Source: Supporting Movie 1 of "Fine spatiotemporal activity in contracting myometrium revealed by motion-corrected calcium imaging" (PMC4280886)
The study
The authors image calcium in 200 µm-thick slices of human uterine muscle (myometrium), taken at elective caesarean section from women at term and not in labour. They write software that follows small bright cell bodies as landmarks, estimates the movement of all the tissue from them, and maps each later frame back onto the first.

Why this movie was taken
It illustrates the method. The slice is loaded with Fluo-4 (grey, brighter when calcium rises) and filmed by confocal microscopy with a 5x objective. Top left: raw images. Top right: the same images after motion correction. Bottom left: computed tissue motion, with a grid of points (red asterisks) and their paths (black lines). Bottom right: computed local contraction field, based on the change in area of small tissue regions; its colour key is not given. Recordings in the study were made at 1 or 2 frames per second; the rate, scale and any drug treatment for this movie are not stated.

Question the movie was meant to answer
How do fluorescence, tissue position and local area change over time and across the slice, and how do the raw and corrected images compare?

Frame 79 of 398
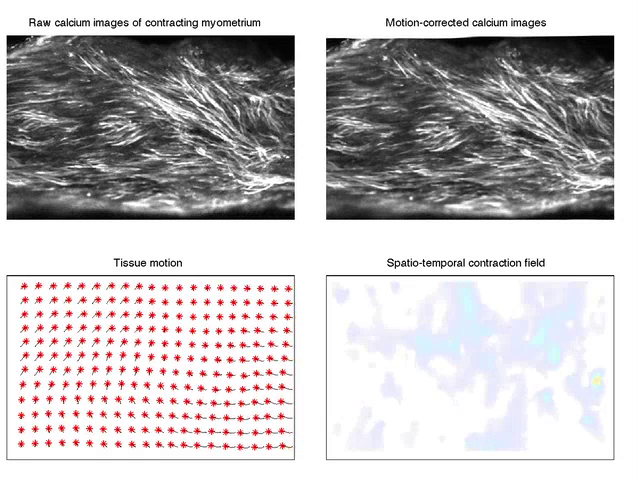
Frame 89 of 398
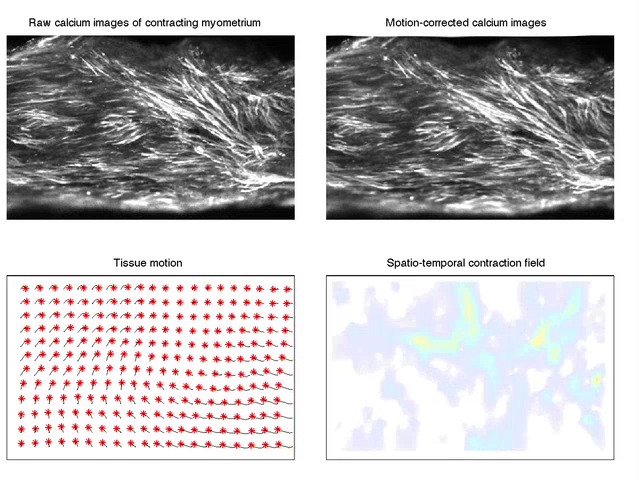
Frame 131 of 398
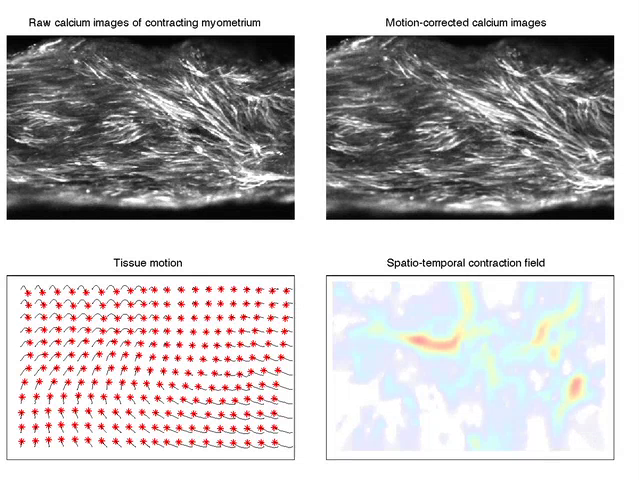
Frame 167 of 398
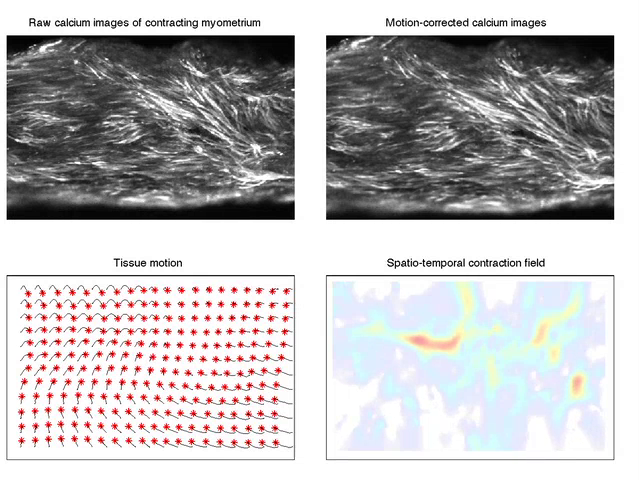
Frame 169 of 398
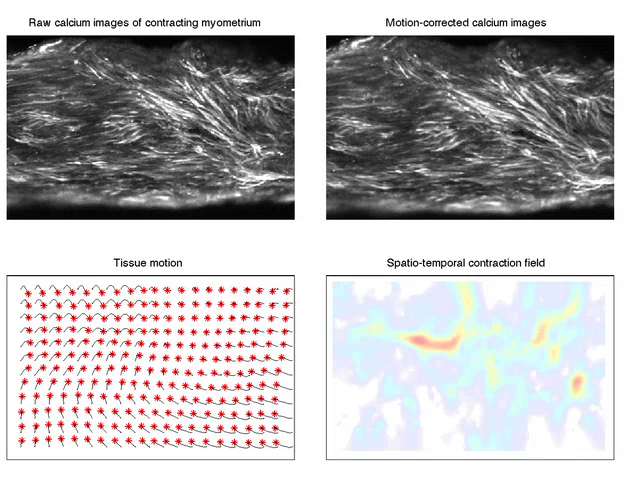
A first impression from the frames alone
Area loss concentrates in narrow bands although calcium is raised throughout the tissue. Frames: the contraction field sharpens from scattered patches (72-80) into persistent bands, with about 30% area loss in the flank core, while Fluo-4 is raised throughout, including where little area is lost. The earlier analysis found hardly any correlation between local area loss and local Fluo-4 gain. The flank core is also the last concentrated strain to fade. Inference: strain localises where bundles of different orientation meet, at mechanically weak or shear-prone boundaries, so calcium maps would not predict local deformation. Sparse landmarks could also draw artificial ridges between tracking points.

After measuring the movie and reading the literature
One strong "contraction" band is squeezed sideways
In one contraction of one slice of human womb muscle, one of the four strongest area-loss spots examined was squeezed across its fibres instead of shortening along them, and calcium matched shortening along fibres better than it matched loss of area.

This rests on one contraction of one slice; the second movie is the same recording, so nothing is replicated, and thickness, collagen and a second cycle could not be tested.

When the slice contracts, its area-loss map sharpens into bands while calcium is raised widely. The flank core is real: the published field shows 0.28-0.29 area loss, landmark-free optical flow 0.27, and the paper's motion grid J 0.72. A uniform contraction sampled at re-detected landmarks makes no core. Other parts are overdrawn. The limb falls from 0.22 to 0.14 in dense flow, the right flank sits in a landmark gap, regions shown nearly blank lose about 10%, and the core is not the last to fade.

The first reader inferred strain localising at bundle boundaries, so that calcium cannot predict deformation. I separated deformation along and across the fibres. Of four strong foci, one, the core, narrows across its fibres by 24% with almost unchanged length; three shorten along their fibres by 16-23%. A second flow method and the paper's own grid agree on the core. Fibres turn by about 30 degrees across it, but field-wide fibre-angle change does not predict area loss, and the top decile of area loss is no richer in across-fibre compaction than the rest (32% vs 33%). The squeeze is therefore a local feature, not a rule.

Calcium gain correlates with shortening along fibres (r = 0.60) and negatively with shortening across (-0.40); in area the relation nearly vanishes (0.16). From the lowest to highest calcium-gain fifth, along-fibre shortening rises from 1% to 13%, across-fibre compaction falls from 10% to 2%, and area loss stays at 13-16%. Against this, after removing broad gradients along falls to 0.32-0.54, a -45 degree axis does nearly or equally well (0.33-0.46), the across relation is often not significant, and area rises to 0.26 in one flow. So better matching by directional strain than by area is seen; its fibre specificity is unproven.

That neighbours passively squeeze the core is untested. Tilt, buckling, slippage or fluid leaving clefts would look the same in two dimensions.

The paper already shows the bands and says greatest calcium and greatest contraction do not always coincide (Fig 9A). What I read there does not resolve strain by fibre direction, nor did papers found in my searches. Figs 2, 4, 5 and 6 were not opened as images. The recording's other cycles, with a z-stack, would decide it.

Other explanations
1. Sparse-landmark interpolation ridges. Against for the core: dense flow has it; a uniform strain sampled at re-detected landmarks gives 0.12 there, no ridge; landmark density at the core (4.8) exceeds the median (4.3). For: the upper limb falls about 40% in dense flow; the right flank lies in a landmark gap (1.2) where uniform strain already makes a ridge (0.154-0.162); halves agree only at r = 0.43. Main cause of the core 0.07; of the limb 0.5.
2. Strain localises wherever fibre angle changes (first reader). For: at the core fibres turn from +18 degrees above to -12 below. Against: field-wide angle gradient vs area loss r = -0.10 to -0.15, vs published field -0.05. General rule 0.1; local description of the core 0.6.
3. Out-of-plane tilt, buckling or slippage of a 200 um slice under a grid mimics lateral narrowing. Not testable in 2D; the paper admits slippage and thickness changes. 0.4, overlapping the best explanation.
4. A broad left-right gradient (brighter and shortening more on the right) makes the calcium-strain correlation. For: only one field, horizontal axis alone gives 0.50. Against: along remains 0.32-0.54 after linear or quadratic detrending. 0.3.
5. Dye concentrated by area loss. Against: total area loss hardly correlates and across strain is negative. 0.1.
6. Slower decay of core calcium. Calcium residual at 229 is 0.22 in the core, 0.16-0.21 elsewhere: a small difference in that direction. 0.1.

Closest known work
Nearest, opened: PMC4280886 (source): same slice, same bands, same area/calcium mismatch. Left as new: splitting the strain by fibre direction and finding one focus across-dominated and calcium better matched by along-fibre shortening. PMC4503816 (same group, opened): same slices and method; contraction is one displacement trace of the slice edge; no strain map in the passages read. PMC6882407 (rabbit uterus, passages opened): linear and area strain-rate maps in longitudinal and radial directions with patchy contraction; organ scale, no local calcium. PMC4195266 (skeletal muscle, passages opened): transverse fascicle strain rises as fibres shorten, opposite to the core; no calcium. PMC4989902 (lung slices, abstract only): strain along chosen directions; no calcium. PMC9172765, PMC10952556 (heart, abstracts only): motion-corrected optical mapping with mechanics.

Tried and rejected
Squeezing as the general cause of high area loss: rejected (32% of top decile vs 33% overall). Fibre-angle gradient as general predictor: no positive relation. Landmark artefact as cause of the core: rejected; as contributor to limb and right flank: kept. Slower core calcium: little support. Slower relaxation of across-fibre strain: the field-wide median across strain peaks at frame 217-229 and fades later than along, but early thickening partly masks it; split by dominance 68% vs 51% remains at 229, and the along-dominated second lobe keeps more area loss than the core; not claimed. Area-corrected dF/F makes the area relation negative (to -0.38) and weakens along to 0.14-0.35, but multiplies by the tested variable, so is circular; reported as unfavourable, not used. Fig 9B ROI as the squeezed zone: rejected (along -0.19, across -0.04). No repeated or spliced frames; display saturation at most about 1.7% of pixels.

